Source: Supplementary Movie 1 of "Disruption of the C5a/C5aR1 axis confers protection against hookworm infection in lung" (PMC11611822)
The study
The authors inject infective third-stage (L3) larvae of the rodent hookworm-like nematode Nippostrongylus brasiliensis under the skin of wild-type mice and mice lacking complement C5a receptors, and examine the early lung stage of infection.

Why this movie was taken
It documents the parasite material used for the infections, before any mouse is inoculated. The L3 larvae are maintained in, and separated from, coprocultures (faecal cultures). They were viewed through a binocular microscope and recorded with a camera; the supplement gives x40 magnification, the methods 4x with a 10x camera. The paper gives a larval length of about 3-6 mm. No fluorescent marker or stain is mentioned, so colours are not reporters. There is a single view: a round, partly cropped microscope field with black surroundings. No clock, scale bar or labels are visible in the frames supplied; frame interval and duration are not stated. The paper does not identify individual objects in the field.

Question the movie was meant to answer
What do the L3 larvae look like in the culture material, and what, if anything, do they do over the recording?

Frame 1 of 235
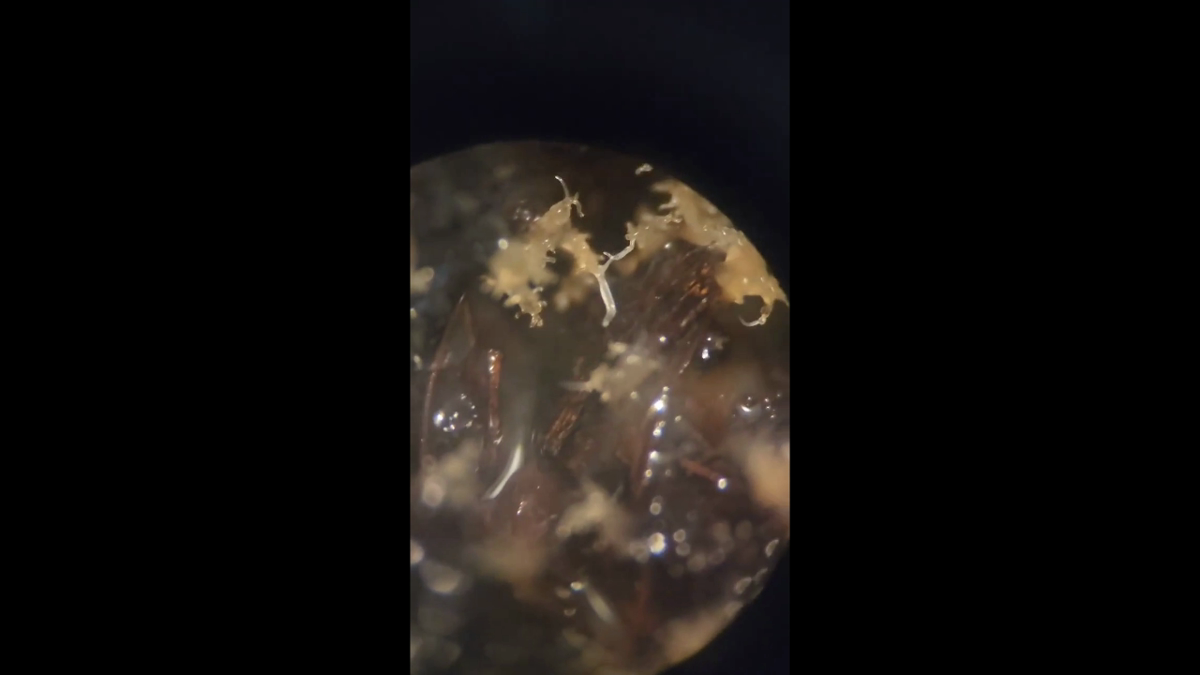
This is a faecal culture holding the infective stage of Nippostrongylus brasiliensis. In such cultures, eggs hatch and the first two larval stages feed on bacteria before moulting into L3s, which do not feed and live on stored reserves. Known L3 behaviour includes climbing moist surfaces, gathering in groups and waving the free end of the body (nictation), which improves the chance of meeting host skin. Body-wall muscles drive this by bending the worm against its pressurised, cuticle-covered body. After entering skin, larvae travel to the lungs, the stage where the study tests C5a receptors. No host is present here; the movie can show only whether the inoculum material is active.

The culture is wet, with droplets beading over dark, fibrous debris that is probably faecal plant matter. Pale, knobbly masses sit on it, bearing slender projections, some curved and free-ended like larvae reaching from a clump. A forked pale strand hangs between two masses; an unsegmented larva does not branch, so it is probably several larvae stuck together by a water film. Fungal or slime-mould growth could look similar, and no internal anatomy is resolved to decide. One still cannot establish motility: independent bending of the free tips would favour worms, while rigid persistence would leave the identity open.

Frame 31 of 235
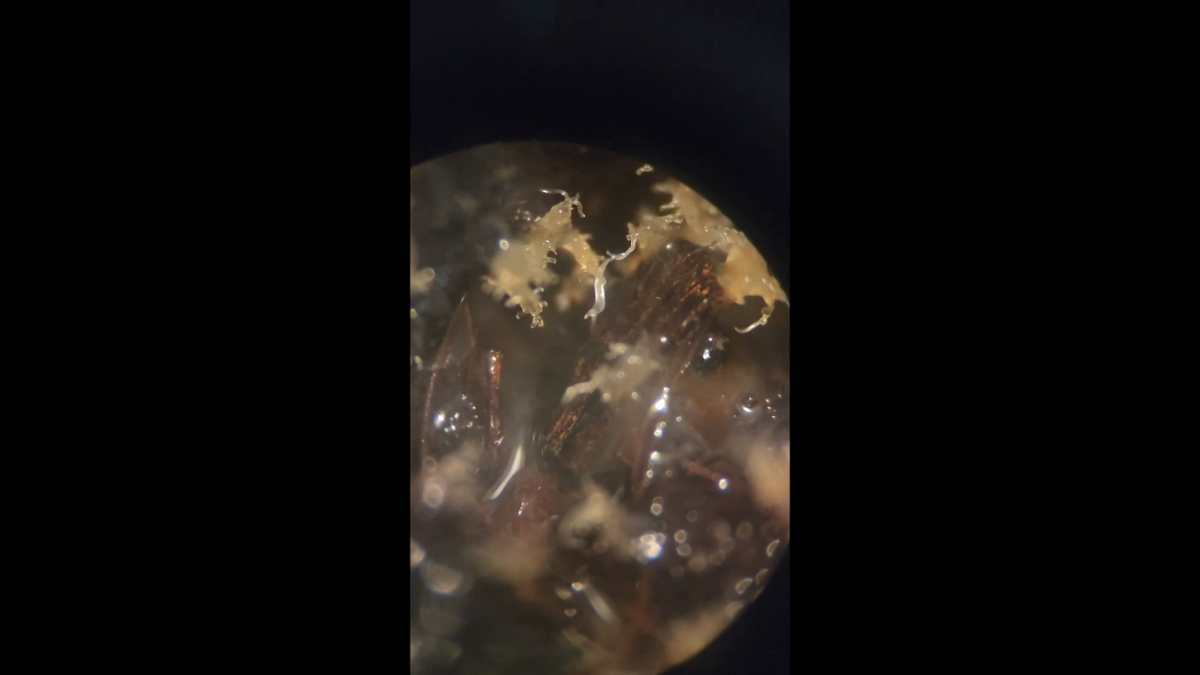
The projections are alive and bending independently, so they are very probably nematode larvae, taken as L3s on the authors' word, and the fungal reading in the earlier note now looks unlikely. The upright tip on the left-hand clump swings over until it lies almost sideways, while a short hooked larva right beside it stays rigid. The one beneath the right-hand clump straightens outward and then hooks back. Plant fragments beside them stay still, so neither a knock nor drift explains this.

The hanging strand curves one way and then back, and its lower end repeatedly parts into two small tips. It is more than twice as wide as the single larvae nearby, which supports several larvae held side by side, probably by the surface tension of a shared water film. The fork is a second, thinner strand from the right-hand clump: a narrow neck, probably film or a larval end, joins it to the bundle's base while its own free tip lifts and falls.

Nematodes have only longitudinal body-wall muscle, so each swing probably reflects shortening on one side while internal pressure and cuticle restore length. With the rear presumably anchored in the clump, bending sweeps the free end through air rather than driving crawling. This resembles nictation, which N. brasiliensis larvae do often in other work (PMC4133384), but no host cue is shown, and lamp warmth or handling could be stimulating it.

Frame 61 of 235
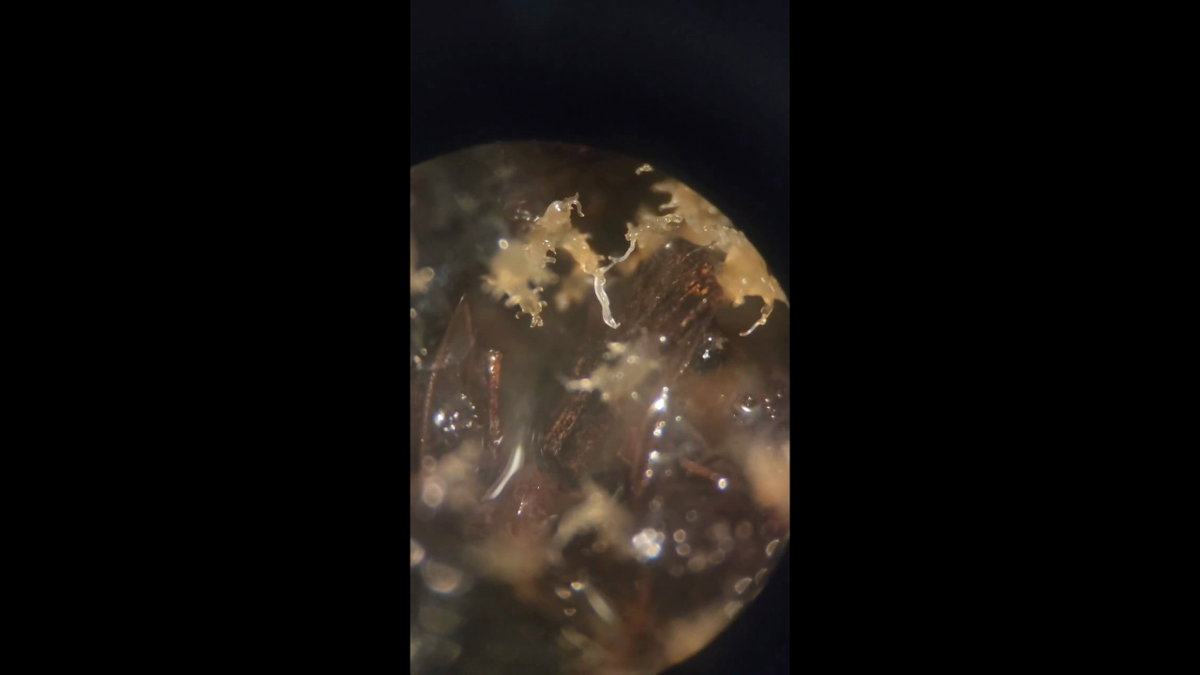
The larvae keep waving from fixed bases, and one is now drawn back onto its clump. The free larva on the left-hand clump rises, swings sideways, arches into a loop and ends folded against the mass, leaving only a rounded bump. Its own muscles probably begin the curl; once the body touches the wet surface, capillary adhesion may hold it down. Whether it can peel free again would test that.

The hanging bundle swings across and back more than once, mostly as a unit, but not without splitting. A slender larva first reaches out beyond its end; when the bundle then bends the other way, one thin tip is left hanging on its own from the side before it closes back against the rest. The film therefore couples these larvae while still letting single bodies part and rejoin. The larva under the right-hand clump hooks back, then extends again. A thicker projection on the middle clump also bends up and down, extending the activity to a further group; it may be several adhering larvae.

These movements share no common direction or timing, which argues against an air current. They suggest each larva or bundle follows its own bending rhythm. No larva visibly leaves its clump.

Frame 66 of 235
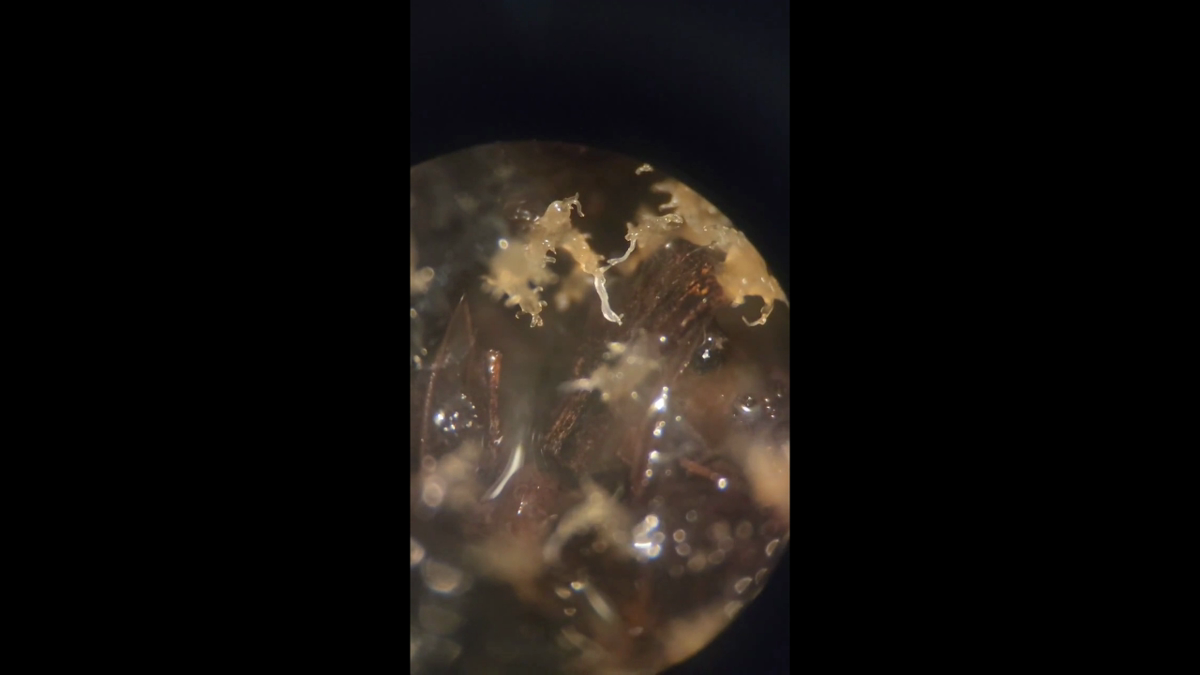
The anchored larvae keep bending over this short interval, and the clearest is the one beneath the right-hand clump. Its free end goes from nearly straight to curling steadily back toward the clump while its base stays put, as expected if muscle along the inner side of the curve shortens.

The hanging bundle makes a smaller movement: its upper part holds position and its lower end bends outward. Bending is therefore not uniform along it, perhaps because the larval tips are less constrained by the shared film.

The out-of-focus projection on the middle clump shifts slightly, and an arm of the blurred clump below reaches further out, so activity probably extends to deeper groups. A nearby wet highlight also changes shape; a hidden larva disturbing the film is possible, but no body is resolved. The left-hand clump scarcely changes, and no larva visibly peels free there.

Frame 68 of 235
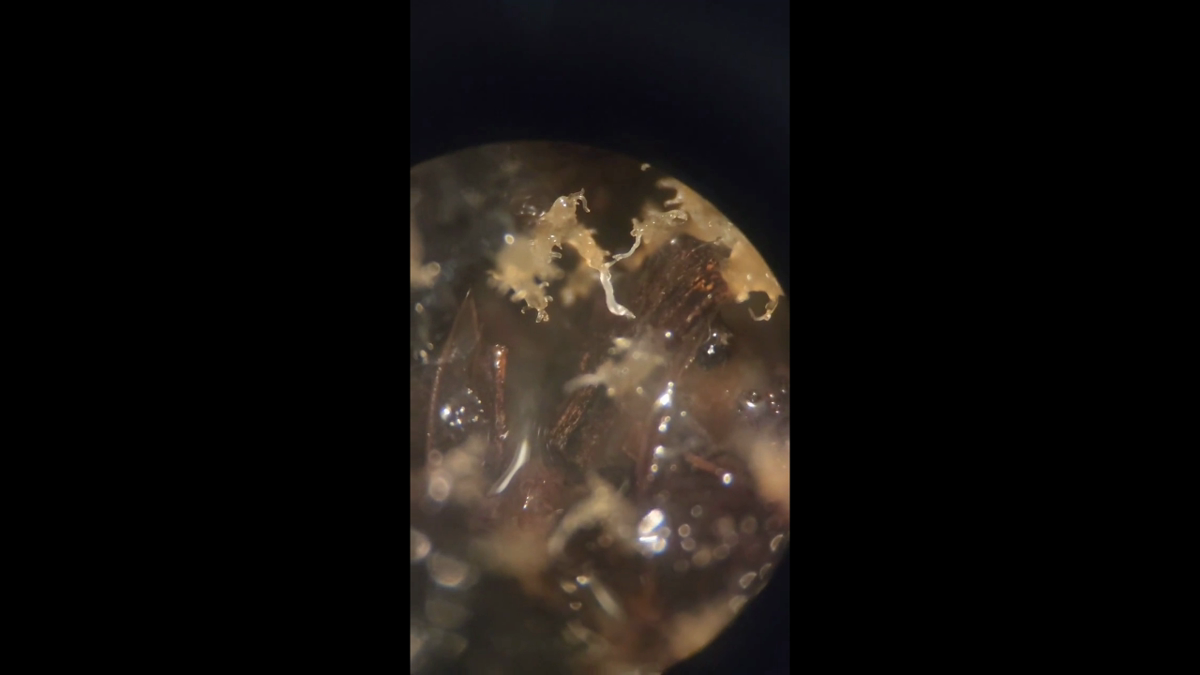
The hanging bundle continues the outward bend it had begun, and the bend is concentrated in its lower third. Its attachment to the left-hand clump holds while the free end swings further toward the plant fragment. The whole field slides slightly at the same time, including the inert debris, so only this change relative to the base counts as larval movement.

The two small tips at the end are still parted at first, then close into a single point as the bend deepens. Probably the larvae's muscles push the tips apart, and the shared water film draws them together again once they come close. This repeated parting and closing fits several larvae held side by side better than one branched body.

The larva beneath the right-hand clump stays curled, and the blurred projection on the middle clump dips slightly. The larva arched at the top of the left-hand clump barely changes, so activity remains uneven between neighbours, and none leaves its clump.

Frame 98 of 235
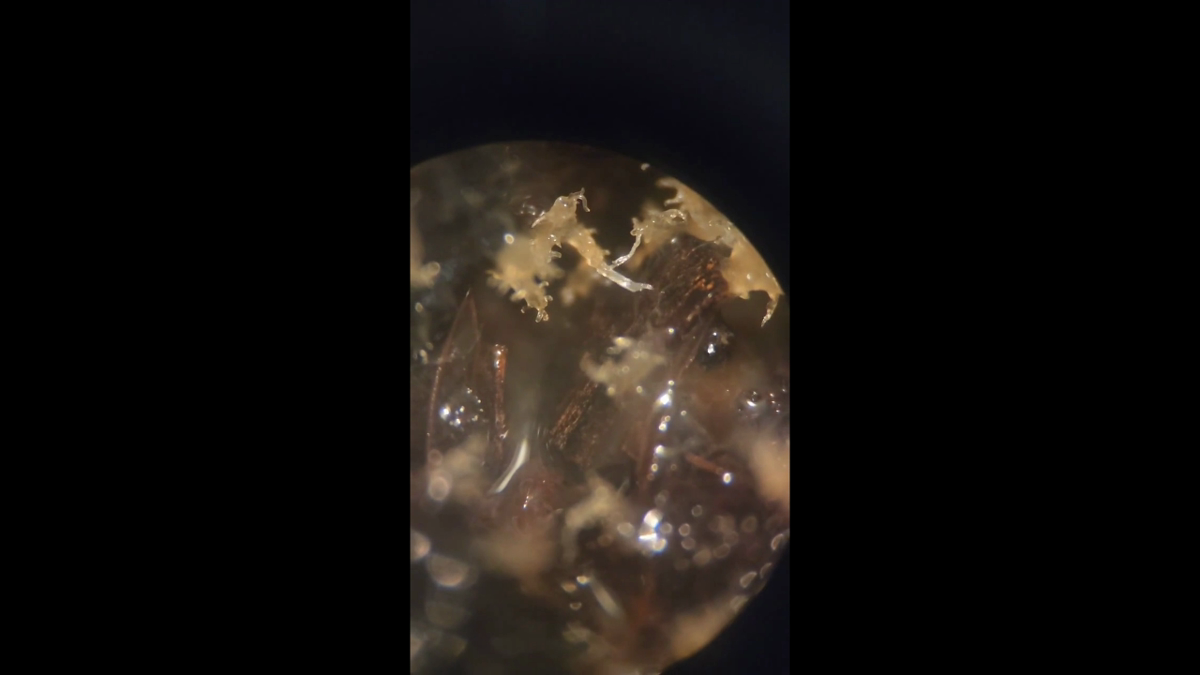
The anchored larvae continue through further bends, and the hanging bundle now swings from nearer its base. It first loses its end hook and hangs almost straight, then lifts steadily toward the fibrous plant fragment until it slopes well out to the side. Active bending has probably moved closer to the attachment, so the whole free length sweeps through air. Its tips stay together during the straight phase and part again late in the lift, further support for separate larvae joined by a water film. The thinner strand from the right-hand clump stays linked to the bundle's base by its narrow neck and shows a doubled end.

The larva beneath the right-hand clump uncurls to hang straight down, bends out sideways again, then drops back and looks short, probably because it now points along the line of sight. The bundle keeps rising meanwhile, so the two are not synchronised. The middle clump's projection changes from outstretched to hooked upward, and the deeper clump's arm alternately straightens and curves, strengthening the case that these blurred groups are alive.

A slender tip emerges from the shoulder of the left-hand clump, close to where the folded larva's end had come to rest. It is probably that larva, which would mean muscle can overcome capillary adhesion, but its identity cannot be traced. No larva leaves its clump.

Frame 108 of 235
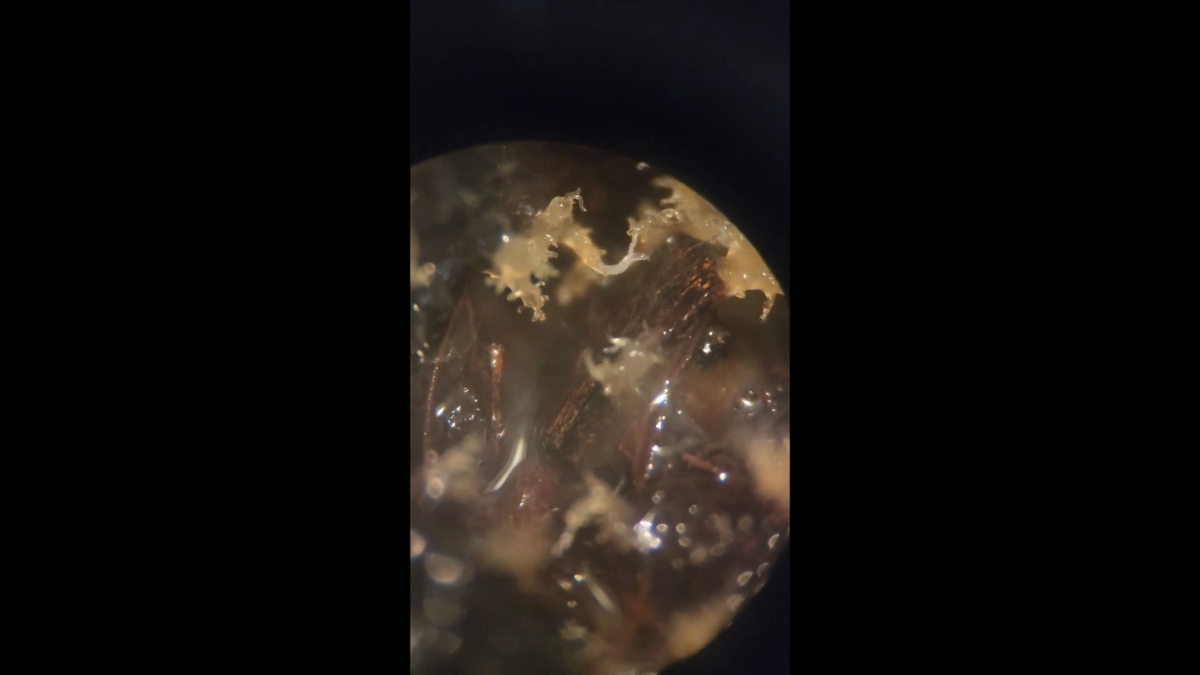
The bundle on the left-hand clump reverses its curve and sweeps up against the strand from the right-hand clump, and the two then fuse abruptly into one bridge. Until now only a narrow neck at the bundle's base joined them. The bundle's end turns up within a frame or so; the bend then deepens more slowly into a shallow U, probably as muscle along the upper side shortens while the attached base holds. One slender tip projects beyond the rest, which fits adhering larvae that are not perfectly aligned.

The strand, whose lower end looks double and may itself be more than one larva, lies along the bundle with a narrow gap for several frames. The gap then closes between one frame and the next: the strand's bright doubled end vanishes into the bundle, the upper part of the strand is left running straight up to its clump, and the bundle's tip sticks out beyond the junction. So sudden a closure after a slow approach fits two wet surfaces touching and their water films coalescing, and makes mere overlap in depth unlikely. Muscle probably brought the larvae close, and surface tension probably pulled them together.

The middle clump's projection hooks upward and the deeper clump's arm bends sideways, though sharper focus there exaggerates the change.

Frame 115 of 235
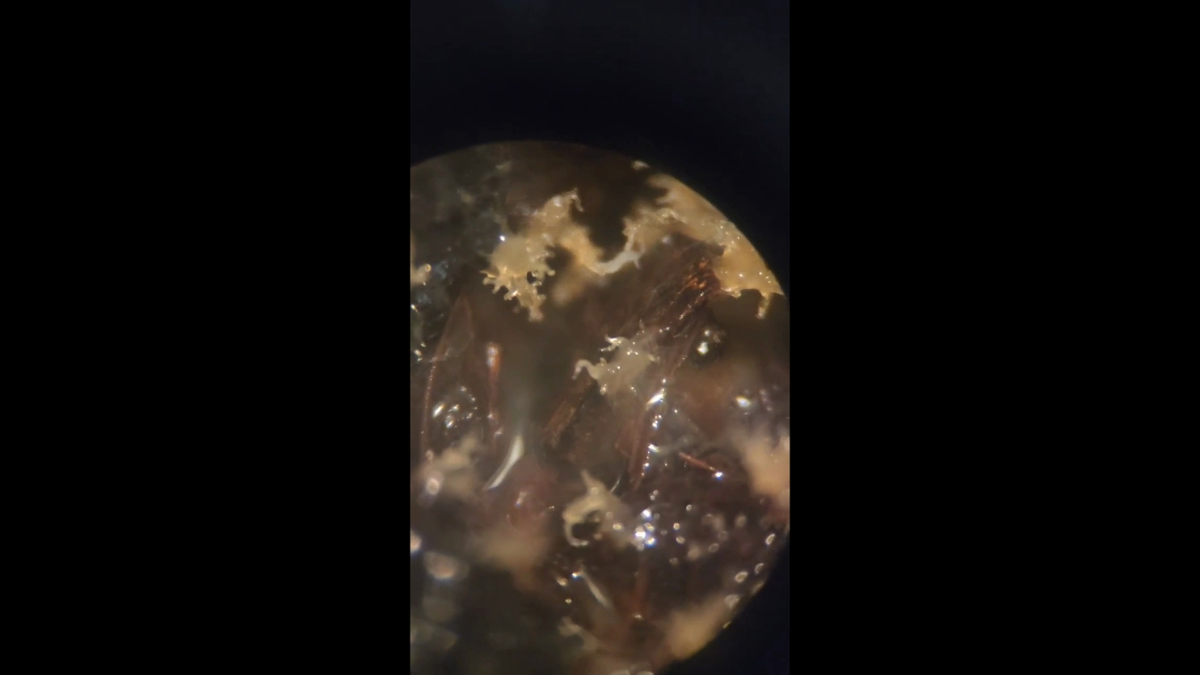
The deeper clump is now clearly active: its long arm curls from a nearly straight reach into a tight hook. It changes little at first, then its outer part bends quickly inward and the curl deepens while the base stays attached. Focus has moved deeper and sharpens this group, but focus alone cannot reverse the direction of the tip. Muscle probably shortens along the inner side of the curve. The arm's thickness suggests several adhering larvae, whose combined bending, helped by the water film, would draw the bundle round.

On the middle clump, the slender projection arches outward and its tip turns down, reversing its earlier upward hook. Plant fragments keep their shape, so these are local movements of the larvae.

The bridge between the two upper clumps persists. Its two parts blur together as focus leaves them, suggesting similar depths and modestly favouring contact over overlap. No larva visibly leaves its clump.

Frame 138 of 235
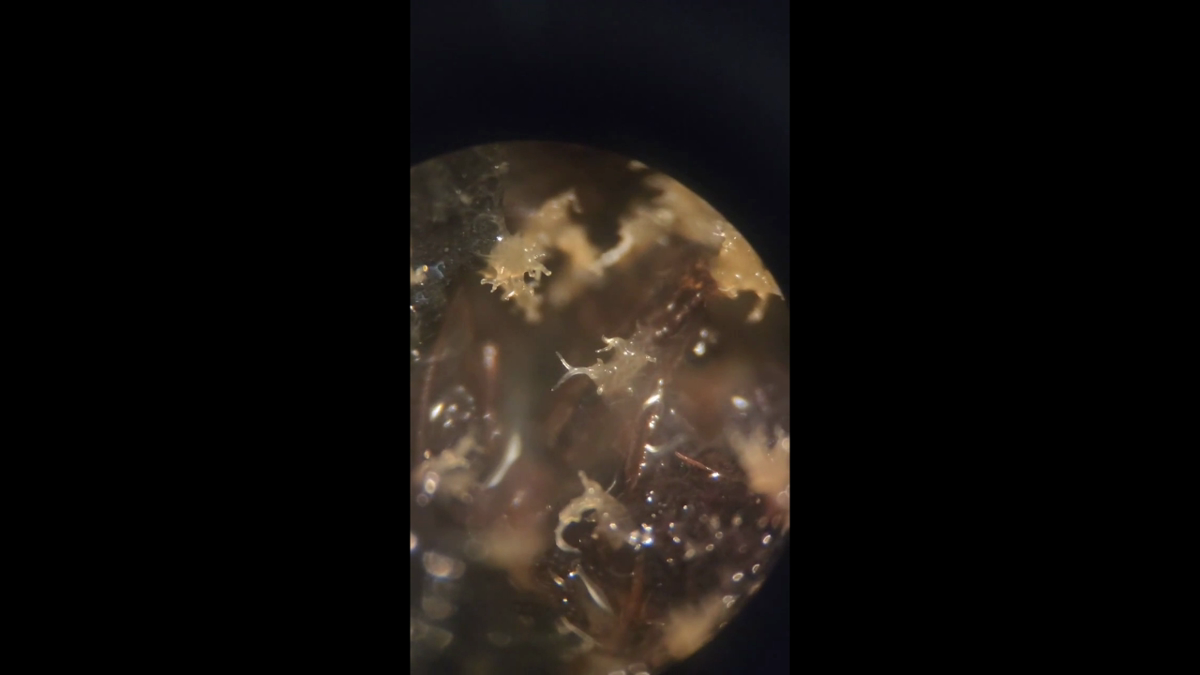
The middle clump's projection opens into two independently moving tips, the clearest evidence yet that these "branches" are larvae lying side by side. It starts as a single downturned hook. One slender tip then rises while the other reaches outward and bends down, leaving a wide Y on a shared stalk. A single nematode body cannot fork or bend both ways at once. Probably each larva's body-wall muscle now bends it away from its neighbour strongly enough to overcome the water film, which still binds their bases.

The deeper clump's arm goes through a full reversal: the hook uncurls, the tip sweeps outward until the arm lies nearly straight, then it curls inward again. Its base stays attached, so this tight curl is a reversible posture, consistent with alternating muscle shortening on opposite sides. The two groups bend differently over the same period, so neighbours remain uncoordinated.

The upper bridge is reshaped although blurred. The bundle's free end, which had stuck out beyond the junction, disappears into it, and the bundle and thin strand merge into one short, thick, nearly straight band between the clumps. This fits larvae drawn together along their length by the joined film, rather than two strands crossing at different depths.

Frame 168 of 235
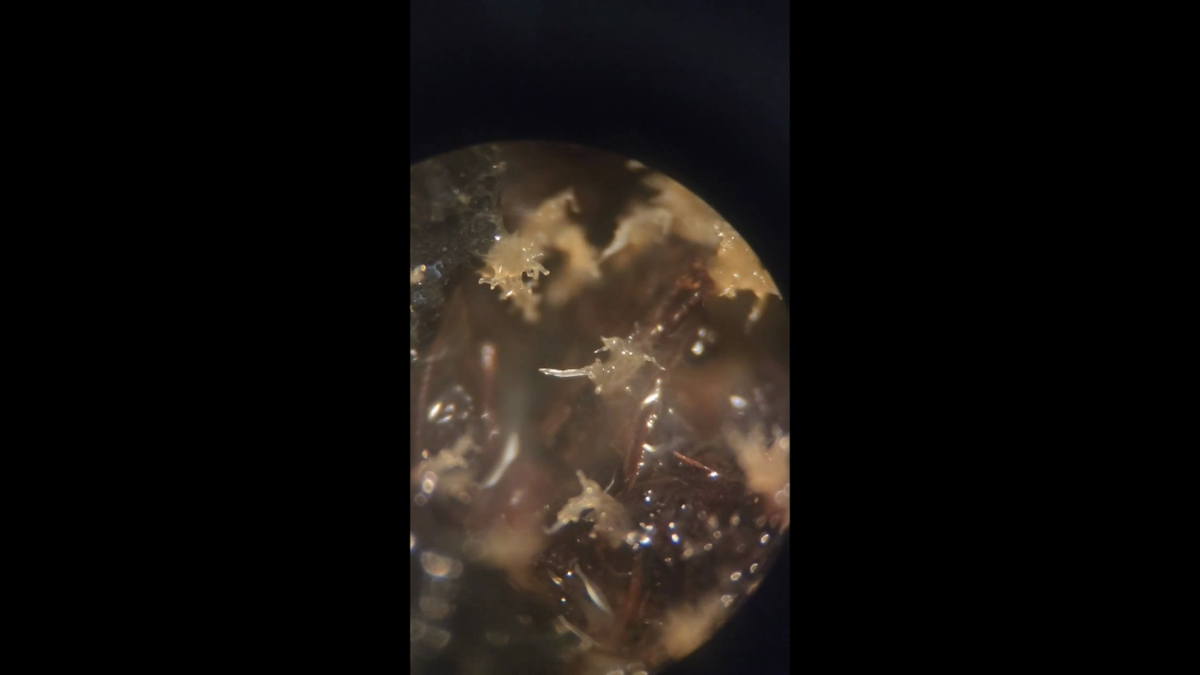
The two larvae at the tip of the middle clump's projection come back together, then bend as one. The wide Y closes quickly into a nearly straight stalk, whose two parallel bright lines fit bodies lying side by side. Relaxed bending probably brought them close enough for surface tension in the shared water film to zip them shut. Afterward the pair stays joined, dips at its tip, ripples gently and re-extends further outward, so the film couples the larvae without immobilising them. Separation is therefore reversible, as it was in the hanging bundle.

On the opposite shoulder of this clump, a slender tip curls down and then stretches outward, probably another larva beginning to wave. The deeper arm uncurls, sweeps out sideways, drops and lifts again, while the arm at the field's edge alternately hooks and straightens. These differing rhythms again argue against a shared disturbance.

The upper bridge thins from its left-hand end. The pale band narrows to a tapered point that only just reaches the left-hand clump, while its wide end stays with the right-hand clump. The larvae in it are therefore probably shifting toward the right-hand clump, with the last link at the left being a narrow film or a single body, although blur hides individual worms.

